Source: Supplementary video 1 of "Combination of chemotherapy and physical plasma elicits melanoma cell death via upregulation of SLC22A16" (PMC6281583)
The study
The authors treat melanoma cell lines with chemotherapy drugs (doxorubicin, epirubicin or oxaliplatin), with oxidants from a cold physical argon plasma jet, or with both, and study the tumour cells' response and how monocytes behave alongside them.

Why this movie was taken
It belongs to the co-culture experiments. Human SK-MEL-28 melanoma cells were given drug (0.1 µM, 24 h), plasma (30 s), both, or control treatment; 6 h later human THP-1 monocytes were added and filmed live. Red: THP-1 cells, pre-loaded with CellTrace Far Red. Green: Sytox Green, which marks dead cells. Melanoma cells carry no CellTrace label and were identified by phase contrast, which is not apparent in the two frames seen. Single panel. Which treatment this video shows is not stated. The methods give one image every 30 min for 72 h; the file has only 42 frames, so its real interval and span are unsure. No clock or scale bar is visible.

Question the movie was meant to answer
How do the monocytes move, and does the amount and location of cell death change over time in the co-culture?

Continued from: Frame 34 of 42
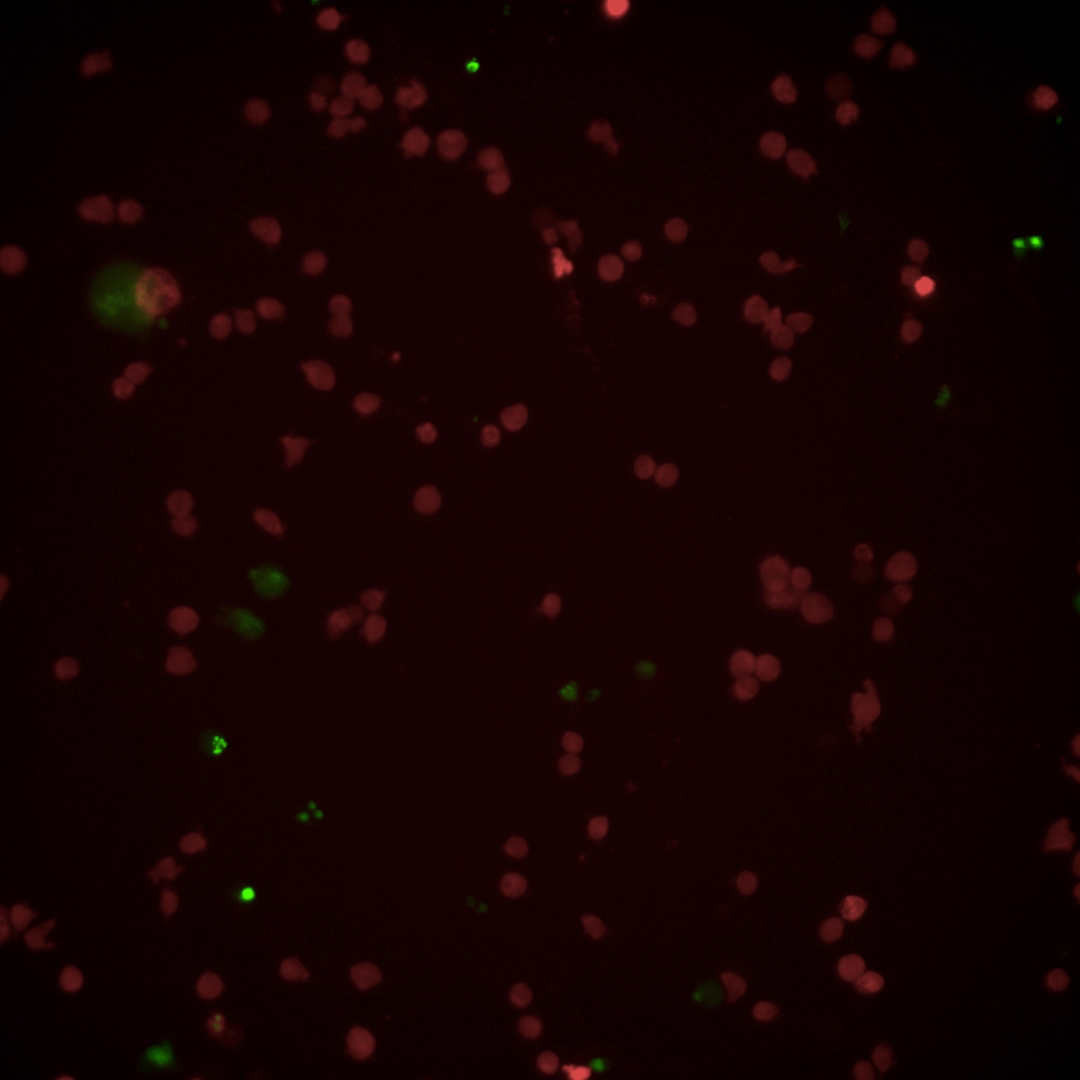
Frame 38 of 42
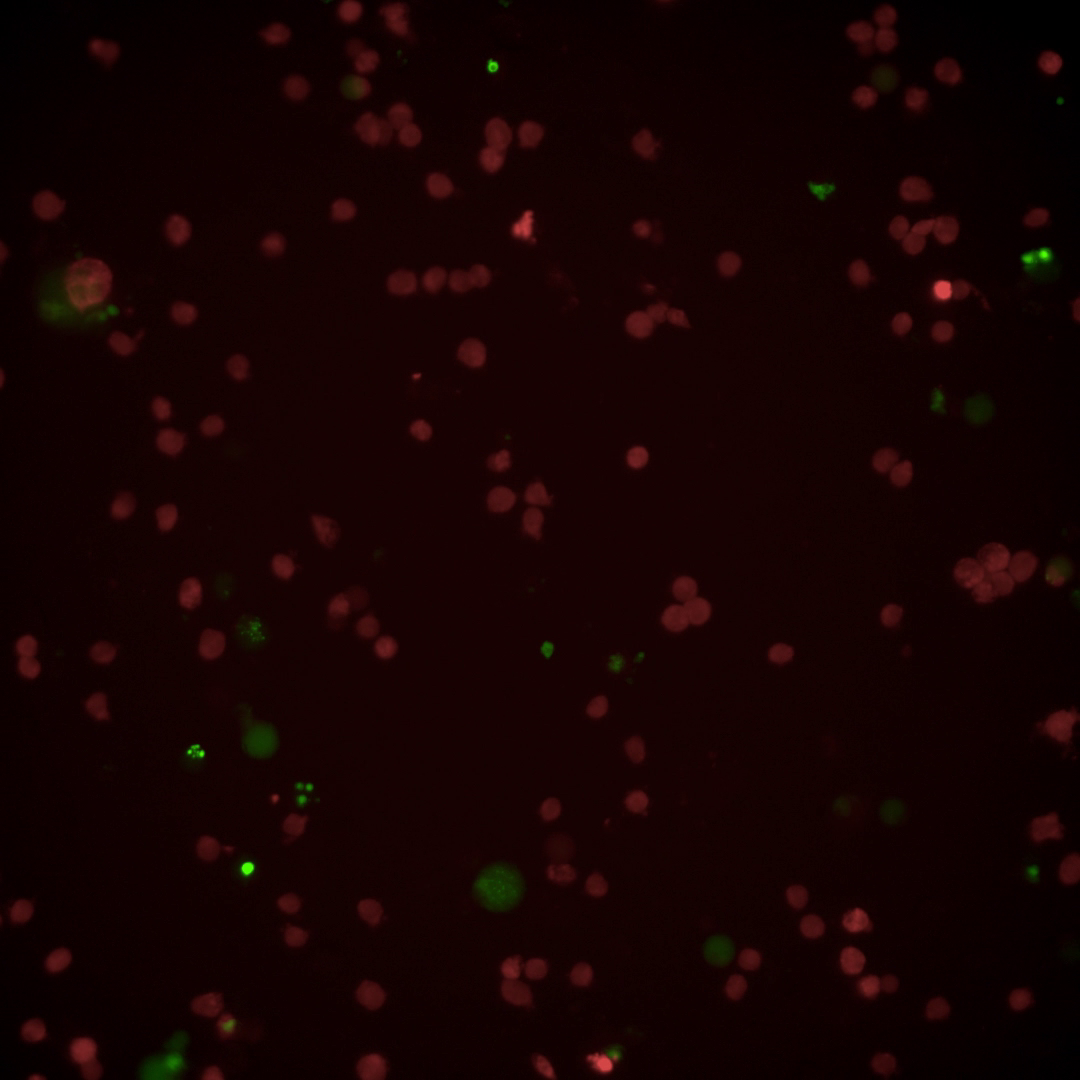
Some monocytes are probably dying by slow leakage, and the rise in Sytox-positive bodies is now clear, to about twenty-six apart from small specks. At the top, upper right and right, dim CellTrace spheres, some beside compact monocytes, have acquired a Sytox haze. The right-hand examples change over successive frames while staying beside their monocytes, and the upper-right sphere loses CellTrace as its Sytox climbs. This repeats the giant bleb's sequence, as labelled protein washes out and nucleic acid enters. Sytox-only balloons therefore need not be melanoma, and some of these deaths may have begun earlier, unseen by Sytox.

A much larger Sytox-positive balloon without CellTrace appeared abruptly in the lower centre and persisted. It may be a swollen melanoma cell or an old monocyte corpse, newly dead or newly in focus. An intense body near the centre dimmed within one frame, consistent with dispersal or defocus.

Monocytes still do not gather around these corpses. In a tight group at the right, a large monocyte, probably the one that divided abnormally, has become mottled with dark cavities, as both giants did before they ruptured; it still excludes Sytox. The second giant's bleb is shrinking and keeps Sytox granules at its base. The condensed monocyte now touches a partner with a long tail, without visible engulfment.

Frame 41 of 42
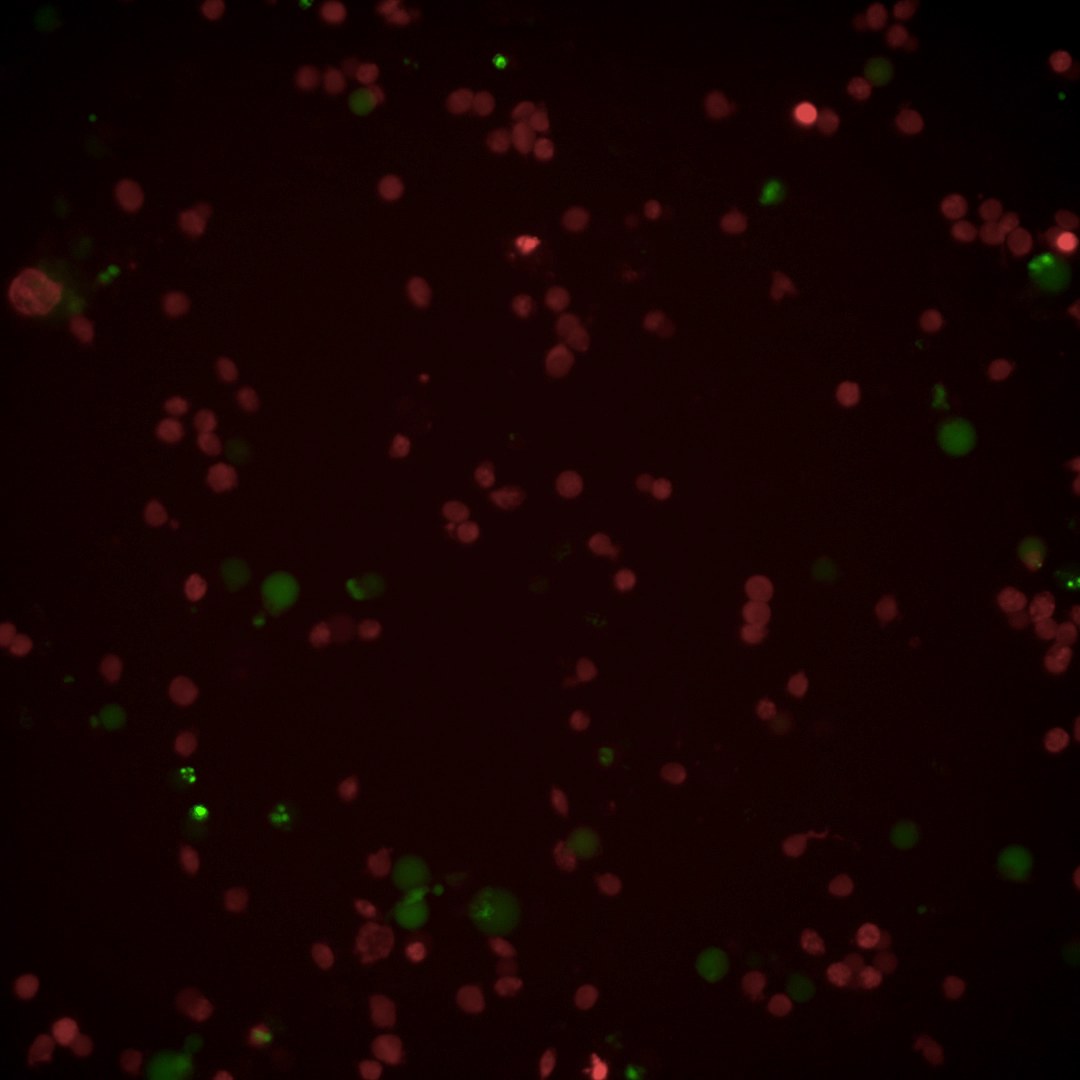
Visible death is still rising, mostly through slow leakage and swelling: Sytox-positive bodies, apart from small specks, now number about thirty-seven against twenty-six at frame 38. Round, Sytox-filled balloons have become more numerous and brighter, and about two thirds of all the bodies lie in the lower half. The clearest case is a dim CellTrace sphere beside a monocyte at the lower centre, which gained Sytox and lost CellTrace over successive frames, repeating the giant's sequence and supporting a monocyte origin for some balloons. At the right, one balloon more than doubled in Sytox signal while the ragged remnant beside it barely changed, so refocusing alone is unlikely. These balloons probably fill as membranes fail and nucleic acid disperses, so some deaths may have begun well before Sytox showed them. Others without CellTrace could be melanoma.

The balloons are scattered, with about as many monocytes around them as around any random point, and most monocytes still move or cluster without gathering there. The condensed monocyte has joined the upper-right group and now lies against a corpse whose bleb is swelling, without visible uptake. A second condensed monocyte has come in at the top and sits beside a dimmer one. The second giant's bleb keeps fading.

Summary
SK-MEL-28 melanoma cells, unlabelled and unseen here, share the dish with THP-1 monocytes. CellTrace follows the monocytes; Sytox reports nucleic acid exposed by membrane failure. At frame 1, about sixty mostly round monocytes lie among about six Sytox-positive bodies without CellTrace. From frames 2–6, monocytes shift individually and some extend protrusions, consistent with actin-driven crawling. From about frame 6, large round cells are repeatedly replaced by smaller touching pairs, probably through division. By frame 41 the field holds roughly twice as many monocytes, many in loose groups, and their typical CellTrace brightness has halved. Part of that early fading also occurs in an undivided giant, so it is not all dilution.

Apart from small specks, Sytox-positive bodies stay at about five to nine through frame 26, then climb to about 14 at frame 30, 18 at frame 34, 26 at frame 38 and 37 at frame 41. Two oversized monocytes lose membrane integrity, one at frame 13 after swelling, the other at frame 22, when it inflates a wide balloon that later fills with Sytox. Similar balloons make up much of the late rise. The real interval is uncertain, so I give frames rather than hours.

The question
The movie answers this partly. Monocytes move individually, typically by just under one cell width per frame and with almost no shared direction. They form groups without visible corpses (frames 12 and 18), and contacts with dead cells are mostly brief (frames 21–23), so I saw no sustained recruitment or proven engulfment. Death rises from about frame 29, with about two thirds of it in the lower half by frame 41. It does not concentrate where monocytes gather: monocytes are about as common around Sytox-positive bodies as around random points.

Part of the late rise may be older deaths becoming visible, or debris entering view or focus. In the study's two companion movies, spread unlabelled cells show through a faint haze in the Sytox channel over 13–35% of the area outside monocytes; here only 0.2–3% is above background, and no spread cells show. Visible death is therefore mildest here, or the settings differ. Treatments are not stated for any of the three, so effects of treatment, and whether monocytes cause the deaths, remain open.

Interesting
Dying monocytes can exchange CellTrace for Sytox. In the second giant's balloon, CellTrace halved from frames 22 to 30 while Sytox rose about tenfold, and smaller dim spheres followed (frames 34–41). Counting Sytox-only bodies as tumour cells could therefore mislead. I am confident for the giant, and fairly confident for the spheres followed over time. A stable nuclear reporter in each cell type would test it.

Oversized monocytes fare badly. Two became mottled and ruptured; a third apparently split three ways at frame 24, partly fused back, and probably became mottled too by frame 38. Failed division may make such cells polyploid and fragile. Three cells make this tentative; DNA-content imaging with lineage tracking, in monocultures and co-cultures, would test it.

One compact, very bright monocyte can be followed from about frame 9 to 41 without taking up Sytox, often beside dimmer partners. CellTrace Far Red can label undivided cells over a fivefold range (PMC6446909), so brightness alone proves little, but the cell is about a fifth narrower than its neighbours. It may be apoptotic with an intact membrane, or a small, heavily labelled cell that does not divide. Annexin V, a caspase reporter and a pH-sensitive engulfment dye would separate these.

